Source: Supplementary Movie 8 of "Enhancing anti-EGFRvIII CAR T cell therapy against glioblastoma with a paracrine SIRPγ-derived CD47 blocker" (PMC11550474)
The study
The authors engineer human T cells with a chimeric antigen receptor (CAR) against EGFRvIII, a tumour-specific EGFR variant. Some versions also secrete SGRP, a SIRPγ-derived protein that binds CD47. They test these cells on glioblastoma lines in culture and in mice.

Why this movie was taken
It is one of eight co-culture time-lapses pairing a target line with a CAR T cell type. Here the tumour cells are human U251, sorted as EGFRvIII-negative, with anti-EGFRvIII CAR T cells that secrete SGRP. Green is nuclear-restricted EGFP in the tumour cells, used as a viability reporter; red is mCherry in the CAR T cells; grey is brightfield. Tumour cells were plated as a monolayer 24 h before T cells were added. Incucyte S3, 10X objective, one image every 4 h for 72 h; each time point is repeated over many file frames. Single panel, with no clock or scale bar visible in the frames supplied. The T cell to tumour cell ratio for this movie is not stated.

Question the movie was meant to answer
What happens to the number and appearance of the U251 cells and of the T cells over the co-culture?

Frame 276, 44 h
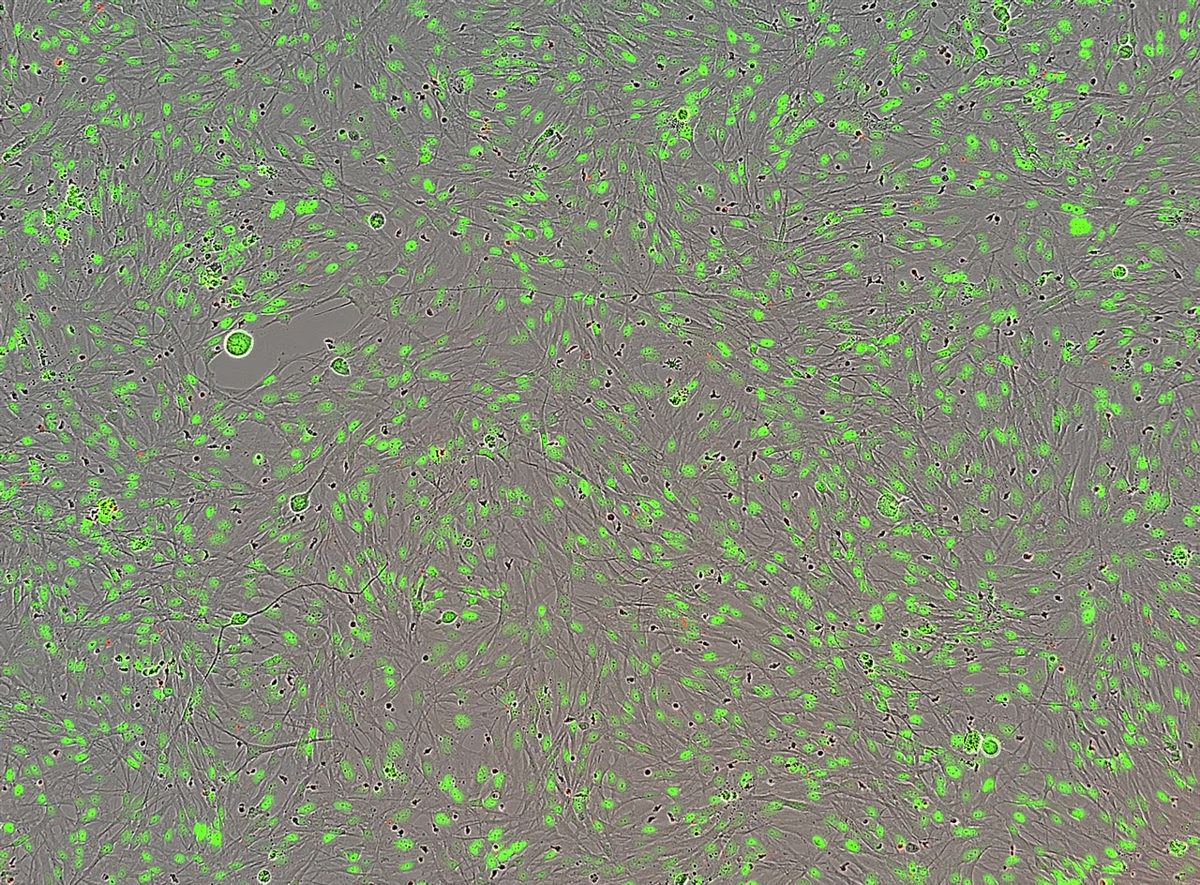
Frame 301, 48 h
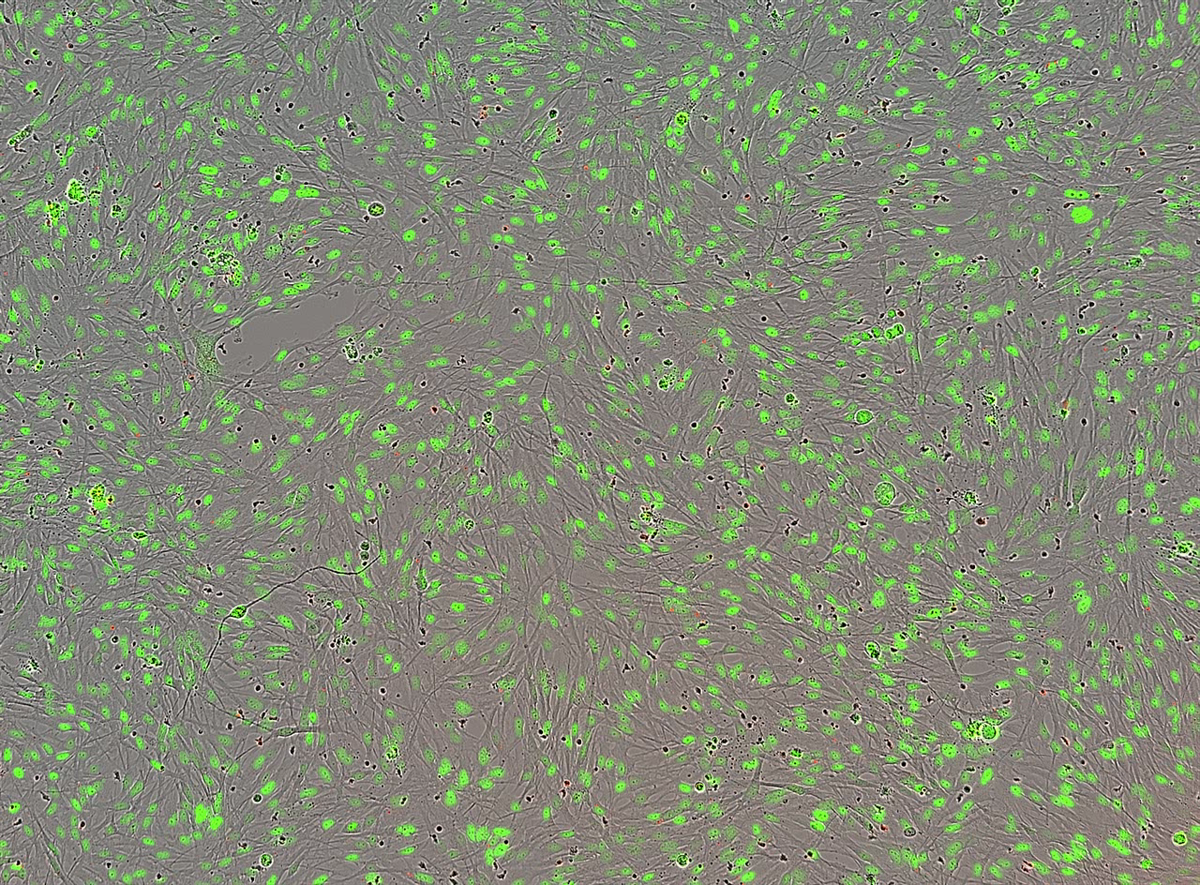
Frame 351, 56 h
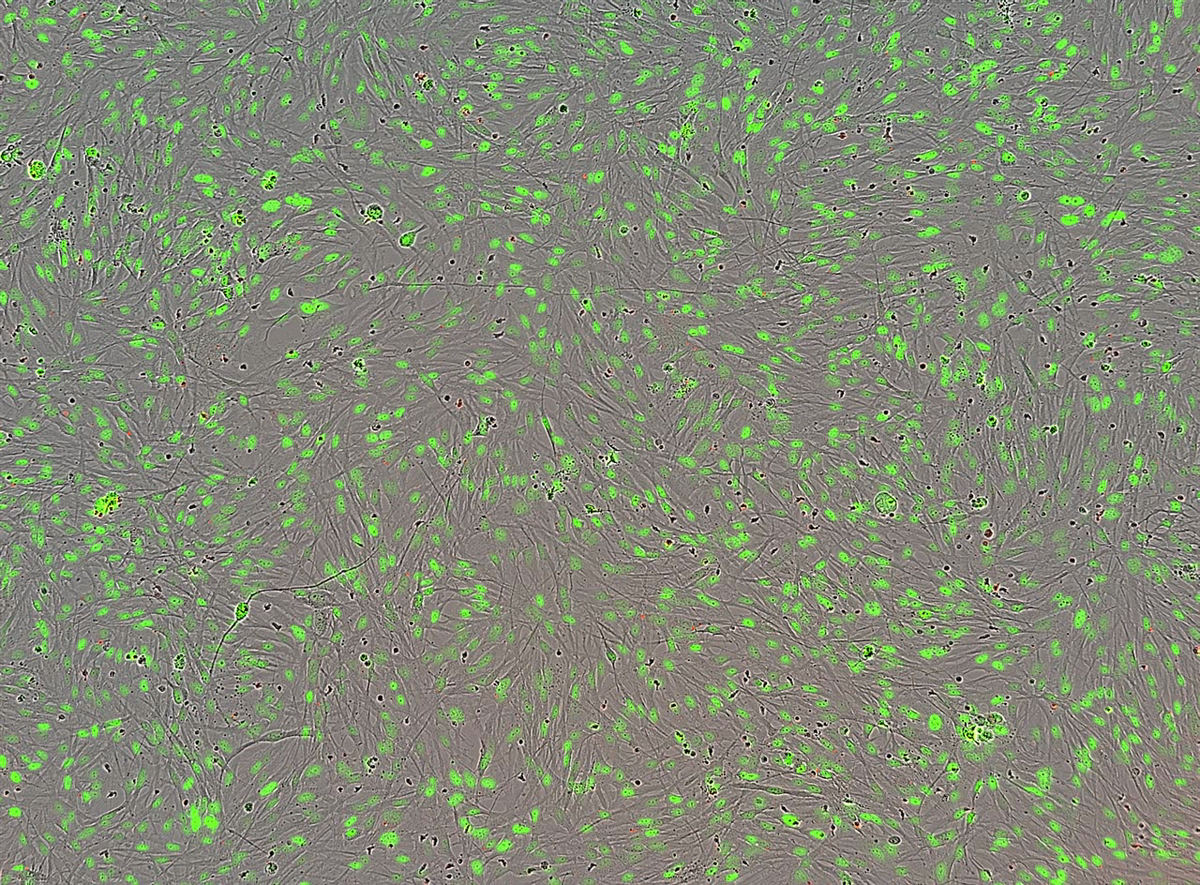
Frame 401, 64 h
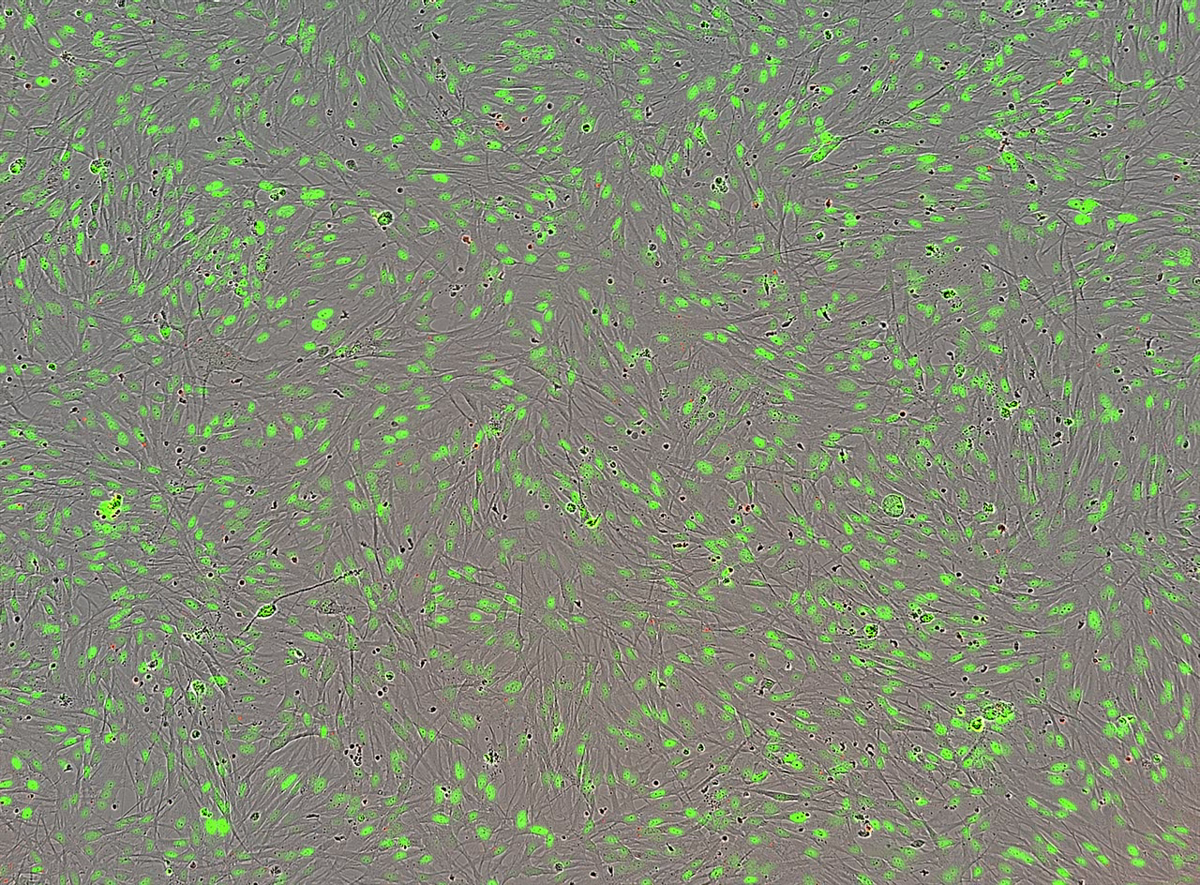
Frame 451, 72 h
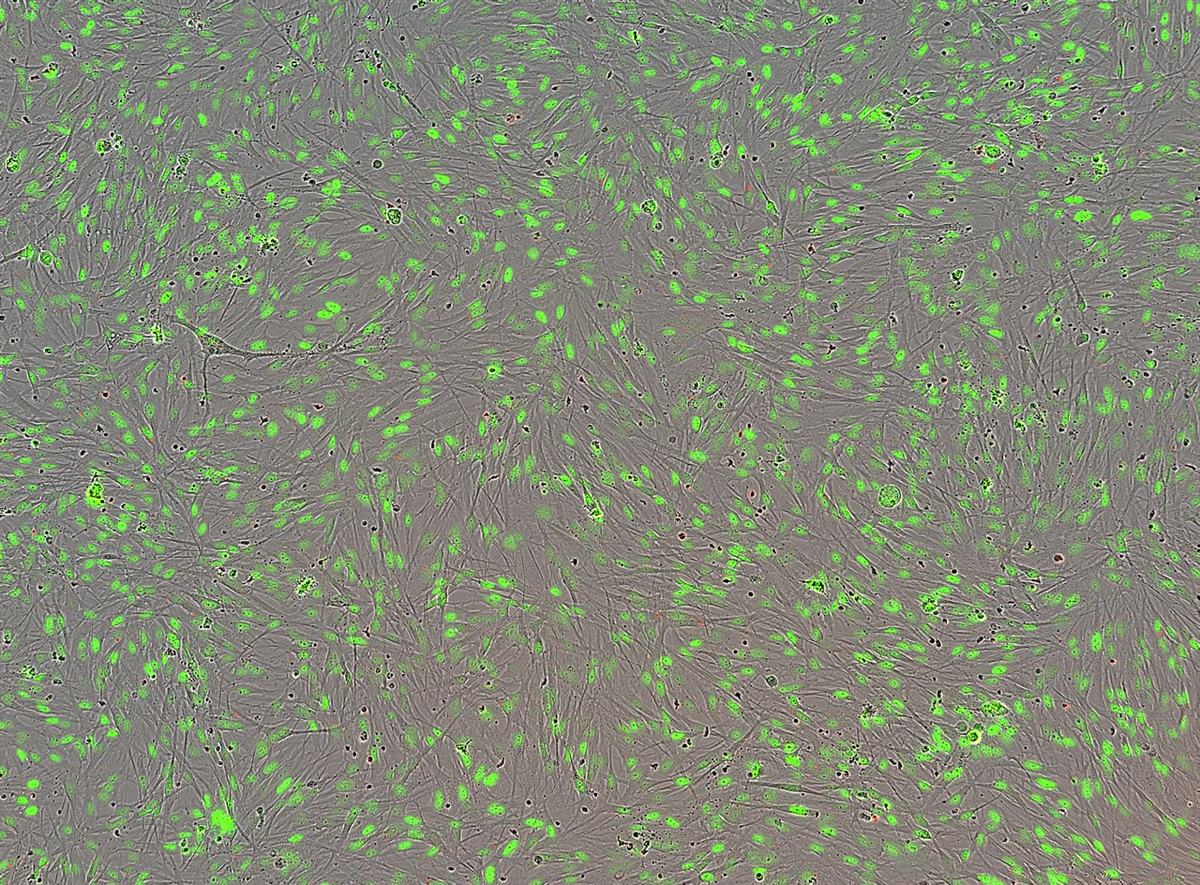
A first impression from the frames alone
A cell with dispersed EGFP specks and no distinct nucleus stays spread for about a day. Seen: after the giant rounds up at 44 h, a flat body with faint EGFP specks and no distinct nucleus lies beside its site at 48 h. It thins into a broad sheet by 52-56 h, stays attached to about 70 h and contracts into a branched body by 72 h. Known: exit from mitosis without division can leave many micronuclei, and a nuclear-restricted reporter leaks when envelopes rupture. Inference: the giant may have slipped out of mitosis into a heavily micronucleated state that can still respread and hold ground for about 20 h. If the same cell, it is a rare view of how long such a cell works without an organised nucleus. A neighbour uncovered at 44 h remains possible.

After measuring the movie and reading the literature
Giant tumour cell seems to lose its nucleus
A giant glioblastoma cell rounds up, and in the next image, 4 h later, a flat cell with diffuse nuclear reporter and no visible nucleus lies beside its site and stays attached for about a day; that the two are the same cell is likely but not proven, and one other cell in the movie looks similar.

First, what cannot be settled. Images are 4 h apart and there is no DNA, lamin or viability label. Whether the flat cell is the giant, whether the rounding was mitosis and where the chromatin went are untested here.

What is seen: a giant U251 cell with a lobed nucleus about ten times ordinary area becomes a bright sphere beside bare ground at 44 h. At 48 h the sphere is gone and a flat granular cell, diffusely green and without an outlined nucleus, lies at the gap's left edge. It widens by 52 h, fades, is attached at 68 h and branched at 72 h. The first reader's timeline holds.

The 'EGFP specks' do not. With brightfield removed the green is nearly smooth, and injected test spots raise the peak count. The dots are best read as brightfield granules. Very small or faint micronuclei are not excluded, particularly as the injection skipped re-encoding.

Identity is likely, not shown. For it: no such body at 40 h, and at 48 h it holds about four nuclei's worth of green. Against it: a faint patch already touches the sphere at 44 h, more than half the green is missing, and red specks are no marker in this cell. I put same-cell at 60%, an uncovered neighbour at 25%.

A second cell in the movie looks alike: large nucleus at 16 h, tethered rounded body with dispersed green at 20 h (9.6k to 8.2k), then a faint sheet without clear nucleus, followed with gaps to 72 h. Its colour texture is less smooth than the first, so small green structures remain possible there.

The count is small: 2 cells in one movie; 1 of 6 large haloed objects on the detector's list; 0 clear in 4 other distinct movies, with one ambiguous cell and a weak detector. One giant in the Movie 5/7 file rounds and respreads with its nucleus, so the nucleus-free look is not the rule.

The most economical reading is failed mitosis with loss of nuclear retention; slow death is the main alternative late on. Nothing ties it to CAR T cells or SGRP.

The paper's figures for this experiment, Fig. 2b and Supplementary Fig. 2d, plot bulk green area only. The nearest paper opened describes giant U-251 cells after X-rays; slippage, micronuclear rupture and enucleated cell behaviour are known from abstracts. This is a tentative new case of a known kind. Two control files are identical and one contradicts its label, so treatment comparisons are unsafe.

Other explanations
(1) Neighbour uncovered as the giant detached, about 25%. For: patch touching the sphere at 44 h; sphere gone with a small pale remnant at its site. Against: 25.9k versus 4.0k in 4 h, though overlap with the sphere may have hidden part of that neighbour. (2) Dying cell that flattens and fades, about 15%. For: green falls to about a fifth between 48 and 60 h, although display scaling and blocky colour make that unreliable. Against: area rises 1164 to 1829 px, later contraction into branches; neither proves viability. (3) Whole event an imaging artefact: very unlikely, eight time points, brightfield and green. The reported specks, however, are best explained by brightfield granules under coarse colour. (4) Uptake of the giant's debris by a neighbour: not excluded. (5) Effect of CAR T cells or SGRP: untested. A diffuse-green body is already present at 0 h elsewhere in the field, so the diffuse look by itself needs no long co-culture.

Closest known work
Nearest opened: PMC9865596 (passages): giant multinucleated cells in U-251 and two other glioblastoma lines after X-rays; U-251 not significantly enriched. Same line and cell type; the passages returned do not describe round-up followed by a nucleus-free flat body. PMC13672370 (opened, my keywords gave no match; abstract only read): mitotic slippage gives deformed, unstable nuclei; same proposed process, different end state. Abstract openings only: PMC9957731 (endomitosis, nuclear fragmentation, micronuclei in giant cancer cells), PMC9960874 (repeated slippage in persistent giants), PMC8080619 (micronuclear envelopes rupture irreversibly), PMC12341899 and PMC7500557 (enucleated cells still move and can be measured). Left as new: at most a two-cell description in untreated-target U251 of a spread body without visible nucleus after round-up; absence from print rests on a few searches of titles and abstracts.

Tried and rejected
Red specks as an identity tag: main case 0-1 specks near the giant and 0 in the body, no more than random (P 0.32-1.0); second case cell 0-2 (P 0.14-1.0), body 2-4 (P 0.015-0.147, uncorrected over 7 frames), suggestive only. Green conservation as proof: fails in the main case (57.5k to 25.9k in 4 h), limited by clipping and compression. Whole-field detectors: the first missed the target, the second finds it at 2 time points among many false positives. Specks as micronuclei: not supported in the main case. Third candidate at (547, 806), 20 h: could not be followed.

